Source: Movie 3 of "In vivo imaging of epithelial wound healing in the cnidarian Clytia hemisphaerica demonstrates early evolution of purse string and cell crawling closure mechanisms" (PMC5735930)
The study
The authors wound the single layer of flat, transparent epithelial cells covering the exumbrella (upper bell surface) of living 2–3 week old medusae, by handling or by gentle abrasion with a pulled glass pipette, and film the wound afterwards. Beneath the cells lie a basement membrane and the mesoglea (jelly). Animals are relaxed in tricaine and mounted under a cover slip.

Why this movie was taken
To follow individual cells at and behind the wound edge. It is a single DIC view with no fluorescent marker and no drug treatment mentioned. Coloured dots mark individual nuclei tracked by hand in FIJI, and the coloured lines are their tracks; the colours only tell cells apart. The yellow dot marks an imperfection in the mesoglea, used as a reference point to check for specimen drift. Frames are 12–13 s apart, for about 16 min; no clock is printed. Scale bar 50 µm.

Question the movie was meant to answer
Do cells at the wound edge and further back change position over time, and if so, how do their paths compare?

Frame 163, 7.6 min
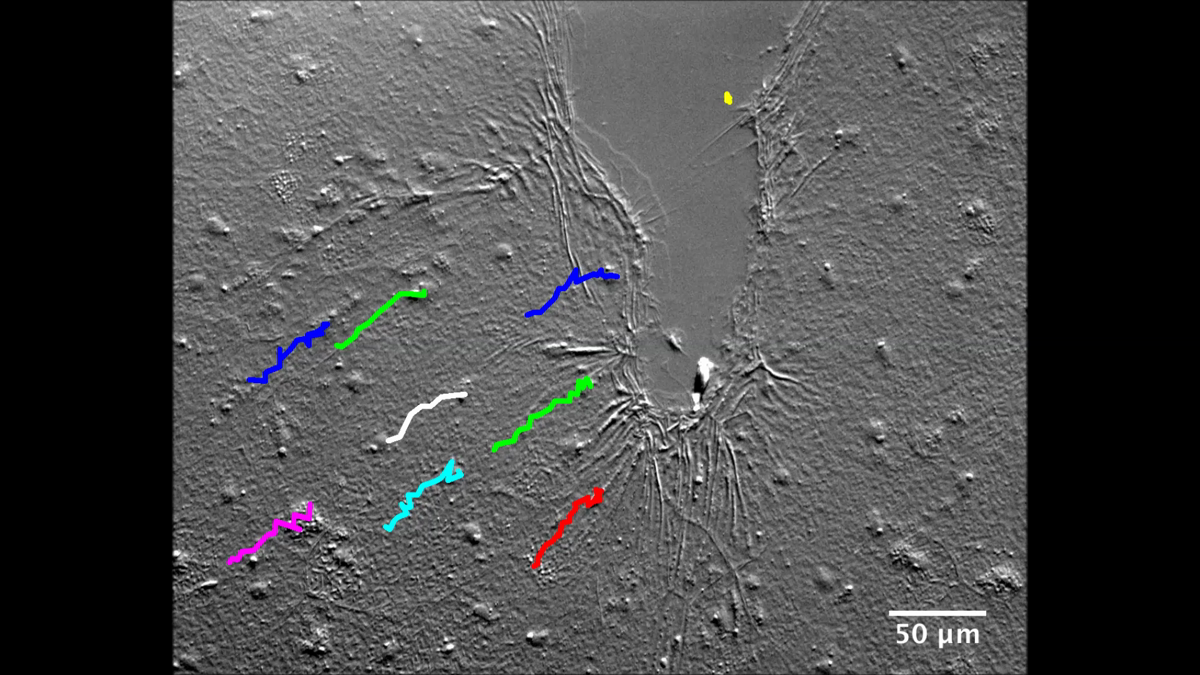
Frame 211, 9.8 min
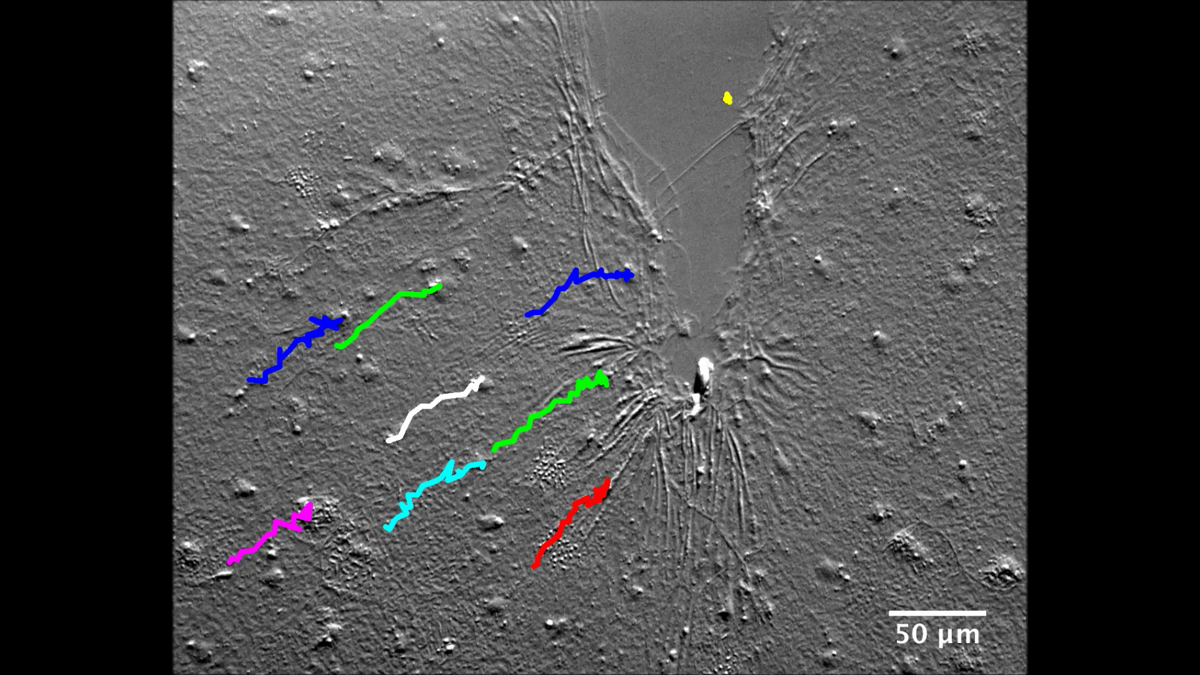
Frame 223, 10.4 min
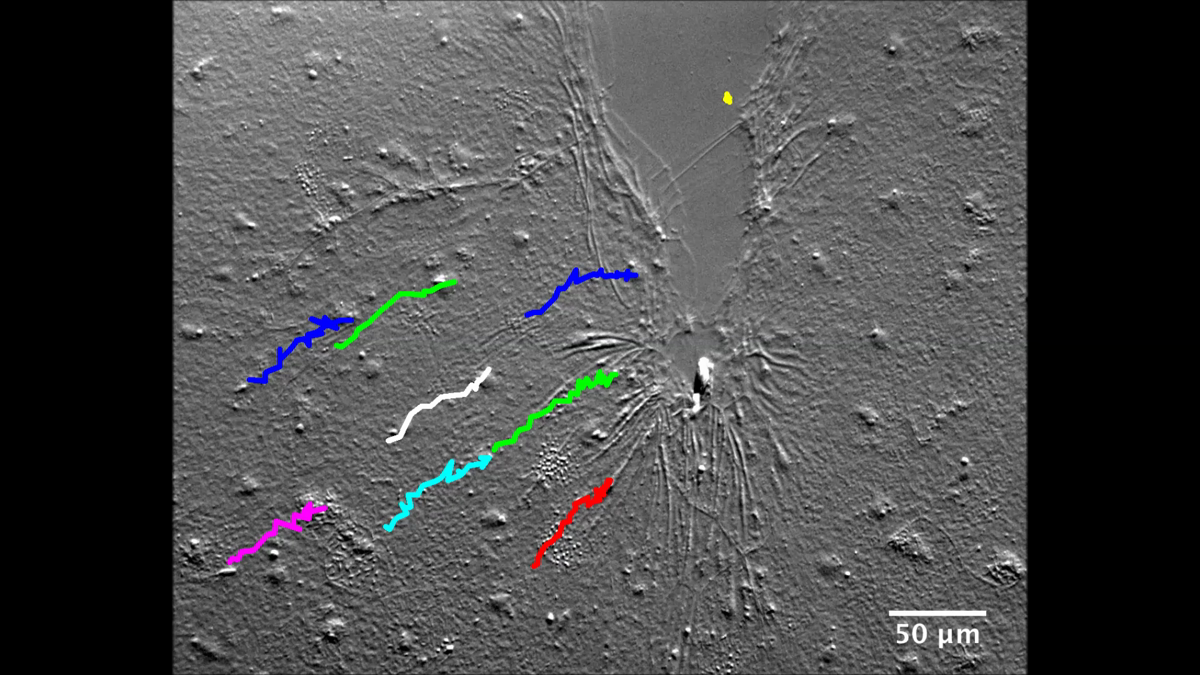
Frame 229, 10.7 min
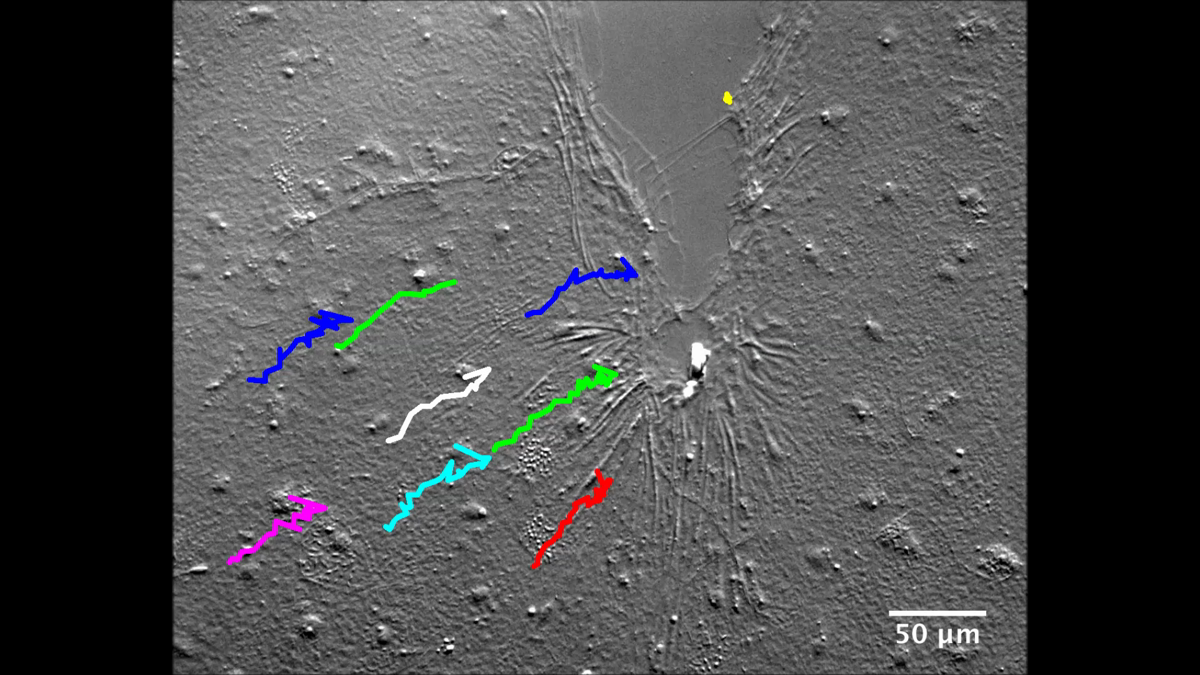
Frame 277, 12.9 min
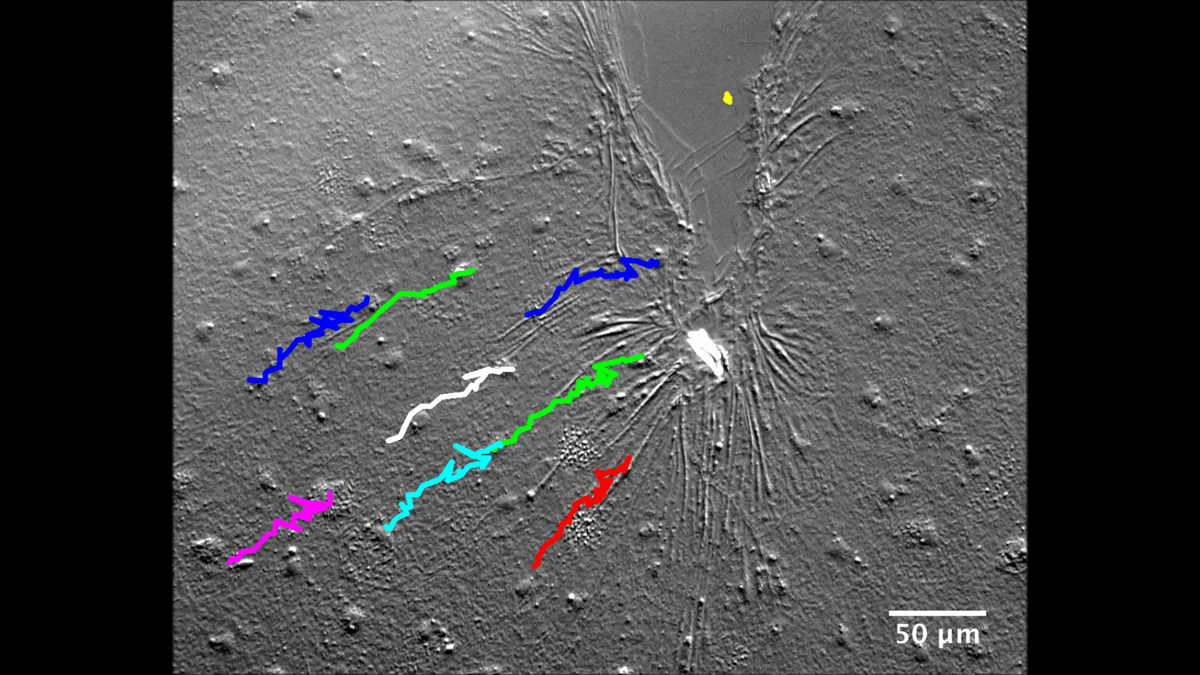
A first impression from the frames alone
Granular rosettes become visible inside the moving sheet during closure. A patch about 20 µm across, roughly the size of one cell region, is barely visible at about 6.8 min. It is obvious at 8.2 min and a sharp rosette of many round granules by 10–13 min. It moves with the sheet and persists to the end. Similar smaller patches appear elsewhere, one as late as about 15.5 min, although some granular patches are present on both sides from the start. Neighbouring nuclei are already sharp while this patch emerges, so a general focus change does not explain it easily. It may be vacuolation or vesicle accumulation in a compressed or damaged cell, secretory granules, a dying cell being kept in the sheet, or apical surface blebs made as excess membrane gathers. The notes use granular patches only as landmarks and do not explain them.

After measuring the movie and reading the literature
Granule clusters appear within healing jellyfish skin
While one wound in living jellyfish skin closed, two measured patches of the moving cell sheet gradually filled with tight clusters of tiny round bodies that stayed to the end, but what they are, and whether wounding causes them, is unknown.

What cannot be tested here comes first: there is one optical plane, no dye and no unwounded sheet. So neither the nature of these bodies nor any link to wounding can be established.

The outer skin of the Clytia bell is a single layer of thin, clear cells about 50 µm wide. As the sheet slides towards the gap, a few patches change texture. I followed the patch the first reader described. Its cytoplasm is smooth for about five minutes; a handful of round bodies then appear, and by about eight minutes they fill a patch some 20 µm across that travels with the sheet to the end. A second patch near the red track does so earlier. Smaller ones stand in the upper sheet but were not measured.

The main worry is focus. Compared with nine neighbouring patches followed the same way, 2 of 2 measured rosettes rise from about 1.1 to about 2.7 times the neighbours' texture; none of the nine controls does so, and the whole sheet becomes slightly less sharp. A global focus change is therefore excluded, but a local tilt is not: the first patch dims with focus at seven minutes, and granular patches exist elsewhere from the start. The second patch is partly hidden by its track, its area and granule counts fluctuate, and its earliest positions are less certain.

In Movie 1 I see similar clusters by eye, one of five movies opened. The numbers are weak: one crop slid until a nucleus entered it, and the other patch has no clean onset. The four movies without rosettes were mostly low resolution, so they are weak controls.

My favoured reading, at about even odds, is that vesicles or vacuoles collect or swell in single cells. Stored surplus membrane is possible, since the sheet near the two patches lost about a tenth of its area by eight minutes; but a patch that shrank more had no comparable rosette, and membrane stores in cultured cells vanish in two to three minutes. DIC polarity was uninformative.

The text I read does not mention these bodies, though Fig. 4 prints both rosettes unlabelled. The nearest later result is actin puncta around closed micro-wounds. What remains new is a repeatable-looking but unidentified structure in the sheet behind the edge. A z-series with a membrane dye, in wounded and unwounded animals, would decide.

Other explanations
1) Existing granules brought into focus by local tilt or thickening of the sheet (about 30%). For: one plane, repeated focus changes, A's dip at 7 min, granular patches present from the start. Against: the rise survives division by nine control patches. Not excluded.
2) Folds, blebs or invaginations storing surplus membrane (about 15%). For: local area about 0.91 (A) and 0.89 (B) of the start by about 8 min. Against: a lower patch shrank to 0.78 and a left patch to 0.90 without a matching sharp new rosette being noted, so shrinkage does not predict rosettes; these last about 8 min or more, whereas stores in cultured cells in PMC4490354 go in 2-3 min. Later strain fits had residuals up to 18 px and are not used.
3) Damaged or dying cell, or surface debris (about 5%). They move with the sheet and no rounding or expulsion was seen; not excluded.
4) Compression or overlay artefact: negligible; controls in the same frames lack it and both rosettes are printed in Fig. 4.

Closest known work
Nearest opened: PMC13329811 (keyword passages): same tissue, micro-wounds, actin puncta in a 'firework' pattern around closed wounds, significance unknown. Same: late, punctate, unexplained. Different: stained actin in fixed cells at the wound itself, not DIC bodies in the sheet behind the edge. Left as new: only the gradual appearance of compact clusters of micron-sized bodies in the sheet away from the edge, identity unknown.
PMC10620158 (keyword passages): same tissue, ATP signalling; only vacuole hit concerns Dictyostelium.
PMC4490354 (keyword passages): 0.5-1 µm membrane reservoirs and about 2 µm vacuole-like dilations after stretch or osmotic change in cultured cells; similar size, shorter life.
PMC3753550: seen in search only.
Other searches found nothing closer.

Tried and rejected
Phase reconstruction to tell granule from vacuole: depended on assumed shear angle, discarded. Strain after 8 min: residuals too large. Movie 1 tracks in a check began on wrong points; in a check one still slid early, so Movie 1 numbers are not used as proof of onset. Area loss as a sufficient cause: not supported. Global focus: rejected by control patches; local focus not rejected. Apparent fading of right-side patches in static crops: patches leave the crop, so no claim.

